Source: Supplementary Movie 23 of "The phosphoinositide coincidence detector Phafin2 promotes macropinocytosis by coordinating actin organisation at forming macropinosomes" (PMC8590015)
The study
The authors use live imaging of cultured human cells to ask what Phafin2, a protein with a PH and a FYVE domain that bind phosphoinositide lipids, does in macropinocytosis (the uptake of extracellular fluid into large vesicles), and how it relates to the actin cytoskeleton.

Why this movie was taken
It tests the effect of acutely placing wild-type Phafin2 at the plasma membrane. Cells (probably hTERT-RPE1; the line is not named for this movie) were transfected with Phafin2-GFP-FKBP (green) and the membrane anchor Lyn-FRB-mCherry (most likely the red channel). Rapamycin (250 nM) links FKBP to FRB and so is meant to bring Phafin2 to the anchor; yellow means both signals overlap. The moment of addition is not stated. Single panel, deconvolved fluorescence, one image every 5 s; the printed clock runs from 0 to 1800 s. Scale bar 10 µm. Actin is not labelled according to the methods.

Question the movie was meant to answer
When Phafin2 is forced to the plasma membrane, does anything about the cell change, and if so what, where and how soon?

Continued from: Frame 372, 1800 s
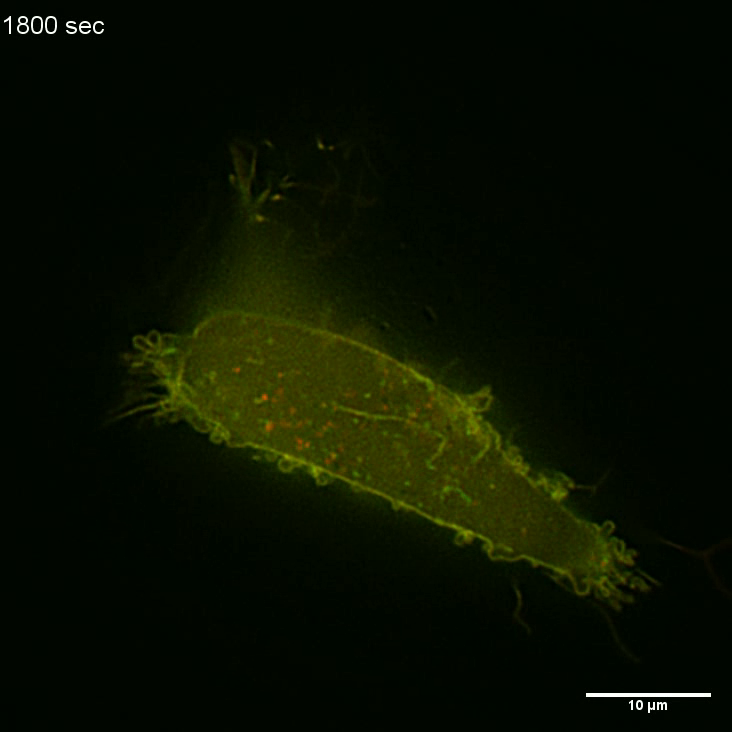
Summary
Phafin2 begins as a mostly soluble protein with a smaller endosomal pool, while Lyn anchors FRB in the plasma membrane. Until 790 s the cell shows vigorous baseline ruffling at its three ends but largely smooth flanks. One ring at the upper end gains Phafin2 in two waves (about 235 s, then lastingly from 385 s) as it shrinks and loses Lyn, the pattern of a newly sealed, maturing macropinosome. A title card then announces rapamycin. In the next image (795 s), Phafin2 lines the cell edge with Lyn and the cytosol is depleted, while a central, probably nuclear, pool drains over several minutes. Closed loops replace spikes and sheets at the right and left ends by 865–915 s and spread along the flanks and upper end by 1030 s. They keep inflating and collapsing until 1800 s, like blebs. Over the same period the cell retracts: the upper lobe withdraws by several micrometres, the left end by 2–3 µm, and strands are left behind. The in-plane footprint shrinks by about a fifth.

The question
Yes. Once Phafin2 is at the membrane, the surface blebs and the cell retracts. Loops appear at least 70 s after recruitment by the clock, first at the right and left ends, then along formerly smooth flanks and the upper end; faster retraction is under way in the same first minutes. Both last for the remaining 15 minutes. Comparing 675 and 795 s with 1265 and 1800 s shows this best. The image content changes across the title card by much more than 5 s of normal motion, so true delays are probably about a minute longer. Cause is only partly answered: there is one cell, without an anchor-only or rapamycin-only control. In its favour, the study's Movie 22, with light-induced recruitment and so no rapamycin, shows similar loops, retraction and fibres. Actin is unseen here. No macropinosome closure is clear after addition.

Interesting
1. The central Phafin2 pool outlasts cytosolic depletion, halving its excess by about 890 s and levelling by 1265–1440 s, while the nearby cytoplasm stays constant. This probably reflects nuclear export followed by membrane capture; confidence is fairly high, since bleaching should dim both. A DNA marker and an export inhibitor would test it.

2. Phafin2-rich, Lyn-poor tubules and spots survive to 1800 s, so endosomal lipid may compete with the anchor. Confidence is high that a pool persists, low about why. A PI3P probe, VPS34 inhibition or a FYVE mutant would test it.

3. A sharp membrane edge comes to cross the base of the upper lobe, beyond which only haze and strands remain. The cell is probably retracting and thickening, leaving retraction fibres. Confidence is moderate: the left end also pulls in while its spikes stay in place, but focus changed at addition and the lobe already withdrew slowly before it. Z-stacks with autofocus, plus an actin or myosin marker, would decide.

